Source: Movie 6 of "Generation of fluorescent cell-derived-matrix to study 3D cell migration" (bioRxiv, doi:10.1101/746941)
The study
The authors describe a protocol for making thin, soft 3D matrices. Fibroblasts (NIH3T3 in this study) are cultured for 8-9 days on gelatin-coated glass and then lysed, leaving the extracellular matrix they secreted. New cells are plated on this cell-derived matrix (CDM) and filmed; the wider aim is to measure cell motion and matrix deformation together.

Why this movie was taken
It is one of a set in which different cell types are each placed in the CDM. Here the cell is a REF52 fibroblast (rat embryonic fibroblast line); no drug or other treatment is mentioned. There is a single greyscale panel that looks like transmitted light; the exact imaging mode is not stated for this movie, and no fluorescent marker is shown. The textured background is the CDM. The printed clock is in hh:mm and runs from 00:00 to 16:00 over 193 frames, so about 5 min per frame if evenly spaced. Scale bar 25 µm.

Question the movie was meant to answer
How does a REF52 fibroblast behave in the CDM over several hours, in shape and position, and does the surrounding matrix change?

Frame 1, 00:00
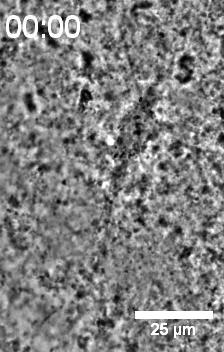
A REF52 fibroblast is about to be followed inside a matrix built by other fibroblasts: NIH3T3 cells secreted it over 8-9 days and were then lysed. In other work such matrices are mostly fibronectin and collagen fibrils, thin and soft enough for a cell to pull on. Fibroblasts grip the fibrils through integrins, which link to actin bundles. Actin polymerisation pushes protrusions forward, while myosin II contracts the cell, hauling its body along and releasing the rear. The same traction should tug the fibrils, so the movie tests cell and matrix together: whether the cell elongates and travels, and whether the network shifts, springs back or stays rearranged.

At the start, the matrix fills the field as a dense, irregular mesh with denser clumps, probably fibril aggregates or remnants of the lysed cells. The REF52 cell is hard to separate from it, because a thin, spread cell without a label has little contrast against fibrils. The best candidate is a finely granular strip running obliquely through the middle of the field, roughly 40 µm long, which fits an elongated cell with organelles packed along its axis. Neither its edges, its nucleus nor a leading end can be identified, so its polarity is undetermined. One frame cannot show traction; the clumps will serve as landmarks for it.

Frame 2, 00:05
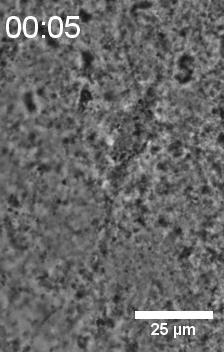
The strip proposed as the REF52 cell now looks more clearly like a living cell, because its contents rearrange within five minutes while the matrix around it stays put. In the lower half of the strip, small dark granules have changed places: several now line its lower edge and one flank, around a smoother, finely textured patch a few micrometres across, and another has appeared on the opposite side. Such granules are probably vesicles, lysosomes or mitochondria carried along microtubules, which commonly move this far in minutes. The smooth patch could be part of the nucleus, which excludes organelles, or just cytoplasm they have vacated.

The strip as a whole has not measurably advanced, and neither end shows a clear protrusion. The large matrix clumps keep their positions, so no traction-driven displacement is detectable yet. The softer contrast spans the whole field, so it is an imaging change, not matrix loss.

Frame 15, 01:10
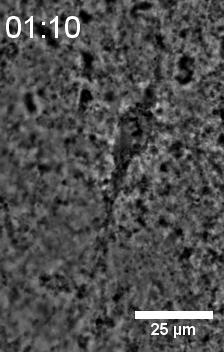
The REF52 cell has settled into a spindle shape and is holding its place rather than migrating. Most of the change comes early: by about 00:15-00:25 the lower half of the body has narrowed, and it then tapers into a thin process trailing away through the matrix, so the whole cell is longer than the roughly 40 µm first estimated. Probably actomyosin drew in the flanks while integrin adhesions kept both ends anchored, and microtubules support the long process.

Inside, a rounded zone with dark, curved bodies stays near the middle of the cell from 00:15 onward. It may be the nucleus with nucleoli, with the smooth patch noted earlier as part of it, though clustered organelles could look similar. Neither end clearly advances, so the cell's polarity remains open.

The matrix already gives a first hint of traction: fibrils beyond both ends, and a large clump beyond the lower process, creep toward the cell by about 0.3-0.6 µm. That is only a little above the uncertainty of roughly 0.1-0.2 µm. The darker tone at 01:10 spans the whole field and is optical.

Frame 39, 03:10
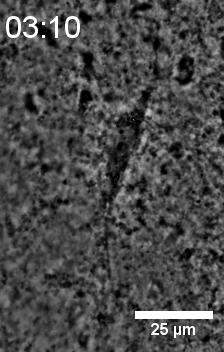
The REF52 cell is tightening into a tauter spindle and pulling the matrix in, rather than travelling. From about 01:30 to 01:50 its body still bulges around the rounded zone. By 02:50-03:10 that flank runs almost straight from the upper tip to the lower taper, as expected if actin bundles are pulled taut between adhesions at the two ends. The lower process becomes a thin, straight line, giving a length of about 60 µm. Above the upper tip, a fine dark strand sharpens late; it could be a slender extension or a matrix fibril.

The rounded zone is now more convincingly the nucleus: it is a clear oval by 01:50, and its dark bodies, probably nucleoli, resolve into two compact spots by 02:30. These then drift together by only a micrometre or two toward the opposite flank, perhaps as the straightening edge presses on the nucleus.

Neither end clearly advances, but the cell is loading its surroundings from both ends. Fibrils above the upper tip move about 0.4 µm toward it, those below the lower end about 0.8 µm, and a large clump some 15 µm beyond the lower process about 1.2 µm. Distant matrix stays within 0.2 µm, so this is local contraction.

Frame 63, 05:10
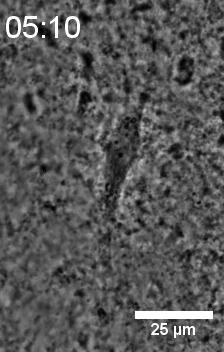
The REF52 cell begins shifting its contents toward the lower end, a first hint of polarity in that direction. The two presumed nucleoli move down the cell axis together by about 3 µm, mostly between 03:30 and 04:10, then nearly stop, so the nucleus is probably being carried as a unit, pulled by actomyosin or pushed by contraction behind it.

The upper body draws back into a rounded shoulder capped with granules by 04:30-05:10, leaving only a narrow neck to the old tip, as a rear would if it contracts while still attached. The lower taper instead thickens and fills with granules, although it shows no clear advancing edge. The straight process beyond it becomes hard to see after about 03:50. It has probably left focus or thinned without letting go, because the matrix beyond it keeps being drawn in.

The large clump beyond the lower process moves another 1.3 µm toward the cell, about 3 µm since the start, and the fibrils around it follow. Traction at this end is therefore strong and sustained, presumably myosin II acting through integrin adhesions. The taut flank was temporary: it bulges again by 04:10.

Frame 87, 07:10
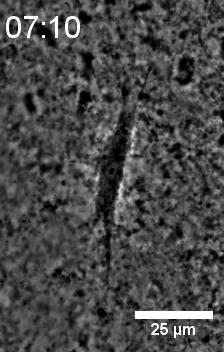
The REF52 cell contracts into a slimmer, straighter spindle while its nucleus keeps moving toward the lower end, strengthening the earlier hint of polarity. The presumed nucleoli barely move until about 05:50, then advance in steps with a pause near 06:10-06:30, ending 5-6 µm lower. Between 05:50 and 06:30 the upper flank bulge draws in and the rounded shoulder narrows, while the lower body stays broad and granule-filled. This fits myosin II squeezing the upper body and pushing the nucleus forward, though pulling from the front is also possible. The sharper cell edges suggest a thicker, rounder body, unless focus has changed.

From 06:10 the lower process becomes distinct again, and by 07:10 it is a straight line about 20 µm long. It lies along its former course, so its earlier disappearance was probably loss of focus or contrast. The upper end still reaches its old region as a narrow taper, so the rear has not clearly released.

The pull at the lower end now holds steady: the clump beyond the process stays about 3 µm displaced, neither advancing nor springing back. Beside the narrowing upper flank, fibrils drift outward by about 0.3-0.4 µm, so tension is being eased there while both ends stay loaded.

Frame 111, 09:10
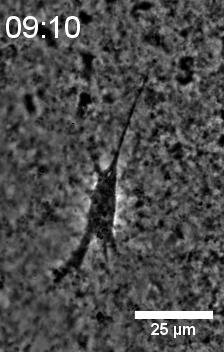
The REF52 cell now truly migrates: it commits to its lower end and drags its body away from a still-attached rear. By about 07:40 it has sent a thin process out obliquely from the lower end, and the straight one then becomes indistinct. This branch thickens through 09:10, beside two shorter prongs, and reaches a pre-existing matrix clump, probably anchoring there through integrins.

Translocation follows protrusion. The presumed nucleoli stay put until about 08:10, then appear about 9 µm lower by 08:50. The upper shoulder retreats nearly 20 µm, mostly after 08:10, while the lower body edge gains only about 5 µm, so the body also shortens, as myosin II contraction would produce.

The upper body is drawn into a roughly 30 µm tail. It runs into the fine strand questioned at 03:10, which was therefore probably a cell extension. A concave edge between the tail and a second spur suggests two rear attachments under tension. The tail tip may be starting to withdraw, and a small dark knot on it disappears.

The matrix starts to unload at both ends. Fibrils around the tail tip move about 1 µm away from the cell as the tail thins, and the clump beyond the lower end regains about 0.9 of its 3 µm, so the cell is giving up part of its earlier grip.

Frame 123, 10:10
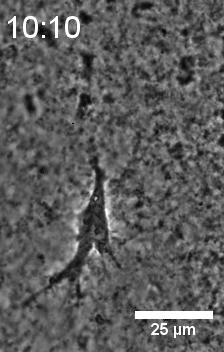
The REF52 cell now frees its rear, and the matrix springs back. The long tail shortens by about 10 µm by 09:20 and is gone by 09:25, an event far faster than the hours spent stretching it. Fibrils beside the old tail tip, still drawn toward the cell by about 0.6 µm at 09:20, jump back by most of that distance by 09:30. Its adhesions probably failed under myosin II tension, letting both the tail and the strained fibrils recoil. A bright vacuole-like spot in the upper body moves about 6 µm toward the front by 09:30, then barely moves.

The stall has a likely cause: the rear is blunt at 09:25, but by 09:30 a stub about 4 µm long fills along the second spur and then thickens into a neck, so this spur probably takes over as the remaining rear attachment. A brief side stub near it is absorbed by 10:10.

At the front, the branch grows a thin extension about 13 µm past the clump, so the clump was a foothold rather than an endpoint. A short prong persists below this branch, and the outer prong on the other side also lengthens, so the front remains divided. Beyond the old lower end, the displaced clump regains another 0.8 µm, as expected once the cell no longer pulls there.

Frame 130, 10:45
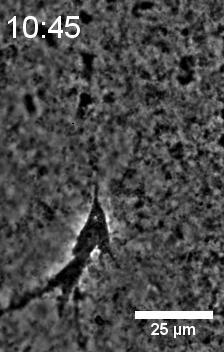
The REF52 cell restarts its rear and puts its weight behind one front. The neck at the second spur slims into a thin thread by about 10:30, and the visible rear tip ends roughly 9 µm further forward. The vacuole-like spot follows at a fairly steady pace, about 6 µm in 35 minutes. This looks like adhesions giving way progressively under myosin II tension, not a sudden recoil like the first tail release.

The oblique branch widens as the body narrows behind it, so cytoplasm is probably being pushed or drawn into it, and its thin extension leaves the field. The outer prong fades and may be shortening by 10:45, so the branch now seems to be winning, though the fork remains unresolved.

A new short prong forms beside the earlier one, whose dark end stays fixed and separates from the cell; it may be matrix or shed material. The matrix changes slowly, without a snap: the clump beyond the old lower end regains about 0.3 µm more.

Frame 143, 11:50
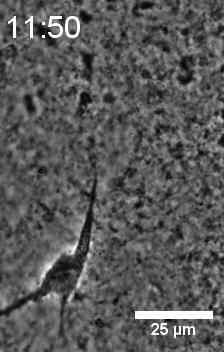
The REF52 cell first resolves its fork, then unexpectedly sends its rear back out. The outer prong shortens and is absorbed by 11:20, while the body swells at the base of the oblique branch. An oval zone with dark spots, probably the nucleus, is recognisable there by 11:20-11:30, so the nucleus has likely followed the winning branch. A second, lower process persists and sharpens into a thin strand about 11 µm long, perhaps a side anchor.

The rear retreats until 11:20-11:30 and the vacuole-like spot moves forward about 7 µm before fading. Between 11:30 and 11:50 the rear tip extends about 11 µm back along the vacated path, first as a fine thread, then as a thicker process. Cytoplasm probably refilled a retraction fibre, or actin drove a new protrusion along the old track; thickening argues against focus alone. The cell is thus bipolar again, perhaps weighing reversal, although its body has not turned back.

A small flank protrusion comes and goes around 11:40. Fibrils behind the rear drift about 0.4-0.5 µm back from the cell, and the clump beyond the old lower end regains about 0.7 µm, so the matrix is relaxing along the path just left.

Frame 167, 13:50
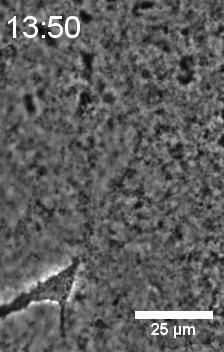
The REF52 cell abandons the possible reversal and moves its mass into the oblique front. The re-extended rear process shortens slightly by 12:10, then withdraws about 20 µm into the body by about 12:25. Fibrils around its tip recoil by 0.3-0.4 µm at the same time, so the process was gripping the matrix, though lightly. Adhesion failure under myosin II tension is the likely cause, and the process was a transient probe or refilled retraction fibre rather than a new front.

The blunt rear then tries both corners. A protrusion of about 5 µm at one is present at 12:50 and nearly gone by 13:10, when the other corner puts out a stub along the vacated track. This second stub holds: by 13:50 the rear is a single point, and fibrils about 10 µm behind it have been pulled roughly 1 µm toward the cell, with the pull fading over 30 µm. The cell has probably built a new rear adhesion and put it under load.

The body becomes a paler wedge as the branch roughly doubles in width where it leaves the field, consistent with cytoplasm flowing forward. A compact dark spot, probably a nucleolus, stays visible in the wedge, ahead of a cluster of granules, so the nucleus has not yet left with the front. The lower strand stays attached, with a taut, concave edge between it and the branch, so it probably anchors the cell's side.

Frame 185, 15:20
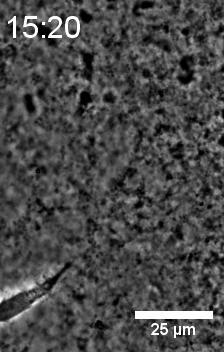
The REF52 cell gives up its side anchor and becomes a simple spindle with one front and one rear. The lower strand holds its length until about 14:05, then shortens step by step from roughly 10 µm to a stub by 14:50, and is gone by 15:05. This gradual withdrawal suggests its adhesions peeled away progressively while actomyosin reeled it in, unlike the abrupt release near 12:30. The concave edges it supported then collapse into a straight flank, which supports its earlier reading as a side anchor.

The remaining rear tip shifts only about 2-3 µm, whereas the granular cytoplasm moves roughly 8 µm toward the front, drawing the rear corner into a tail about 10 µm long by 15:20. The body is thus pulling against a tip that still adheres, as it did before the first tail release. The matrix shows the load directly: fibrils behind the tip stay drawn in by about 1 µm for over an hour, then begin to slip back from about 15:15. The side anchor leaves no comparable recoil. The portion leaving the field thickens, consistent with continued forward flow, though the leading edge cannot be seen.

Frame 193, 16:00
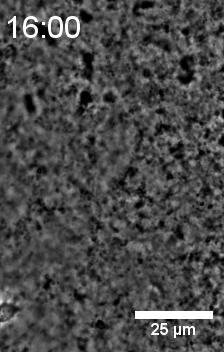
The REF52 cell releases its last visible rear attachment and travels almost out of the field. The tail tip yields only about 2 µm by 15:25, then recoils about 15 µm into the body by 15:35. The fibrils behind it spring back with it: those held about 0.7-1 µm toward the cell at 15:20 have regained most of that by 15:30. This third rapid rear release confirms that the tip was still gripping strained matrix; its adhesions probably failed under myosin II pull. The tail becomes a blunt, rounded rear packed with granules, as its membrane and cytoplasm are taken back into the body. That rear then moves forward about 5-6 µm by 16:00, so the released tension is soon spent and slower migration resumes.

A dark clump appears where the tail had lain and stays fixed. It may be matrix the cell had covered, perhaps its earlier foothold, or material it left behind.

Over 16 hours the cell has gone from stationary spindle to stepwise migrant, and the matrix has behaved largely elastically. The clump once pulled about 3 µm toward the cell is back within about 0.3 µm of its starting place along the line of pull, so little lasting rearrangement remains there.

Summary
The REF52 fibroblast moves by gripping and straining the matrix at its ends, extending a process, pulling its body forward and breaking its rear attachments. Integrins, actin and myosin II probably drive this, though none is labelled. Until about 03:10 the cell stayed in place and tightened into a spindle about 60 µm long, while drawing in matrix from both ends; a clump beyond its lower end had moved about 3 µm toward it by 05:10. From 03:30 to 07:10 its presumed nucleus moved toward the lower end while the upper body contracted, giving it a direction. By 07:40 it had sent out an oblique branch, and by 09:10 the body had followed, stretching the rear into a tail about 30 µm long. That tail released by 09:25. The cell then resolved its forked front (by 11:20), briefly re-extended its rear (11:30-11:50) and withdrew it by 12:25. A new rear point pulled on the matrix from 13:10, a side anchor detached by 15:05, and the last tail recoiled at 15:25-15:35. By 16:00 only the rounded rear remained in view. Slow stretching alternated with rapid release, and the fibrils recoiled with the cell.

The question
The movie answers the question for this one cell. Shape and position are clear: the cell goes from an indistinct strip (00:00) to a taut spindle (03:10), a forked migrating cell with a long tail (09:10), a bipolar cell with a side anchor (11:50) and a rounded rear leaving the field (16:00). Its rear ends roughly 80 µm from the upper tip seen at 03:10, with most travel after 07:40. The matrix does change, but mostly reversibly. The displaced clump stays about 3 µm inward until about 08:10, regains its place gradually by about 13:50, and ends within about 0.3 µm of its start along the line of pull. Fibrils behind the rear recoil by about 0.5 µm at the first tail release, 0.3-0.4 µm at the second and 0.5-0.8 µm at the third, whereas distant matrix moves 0.2 µm or less. Matrix beneath the cell cannot be tracked, the front leaves the field, and displacement is not force.

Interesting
1. The presumed nucleus moves toward the future front from about 03:30, hours before the oblique branch appears near 07:40. Rear contraction may set polarity before that protrusion. I am moderately sure of the order, less of the cause, because the front was forked and other protrusions may have been missed. Label nucleus and myosin II, then inhibit myosin locally at the rear.

2. The tails release within about 10-20 minutes (by 09:25, 12:25, 15:35) and the matrix recoils each time, yet the side anchor peels away over about an hour without clear recoil. Rear adhesions probably carry more load. In synthetic fibre matrices, NIH3T3 cells stretch fibres and then jump forward when rear adhesions fail (PMC6414652); this cell may do so on a smaller scale. The timing and recoil are measured; the mechanism is a guess. Image paxillin with fluorescent matrix and calibrate its stiffness.

3. The rear re-extends about 11 µm along its vacated path at 11:30-11:50, and a stub follows that track again at 13:10. A retraction fibre or matrix track may guide it. The extension is clear, its origin uncertain. A membrane label with an actin reporter would separate refilling from new protrusion.

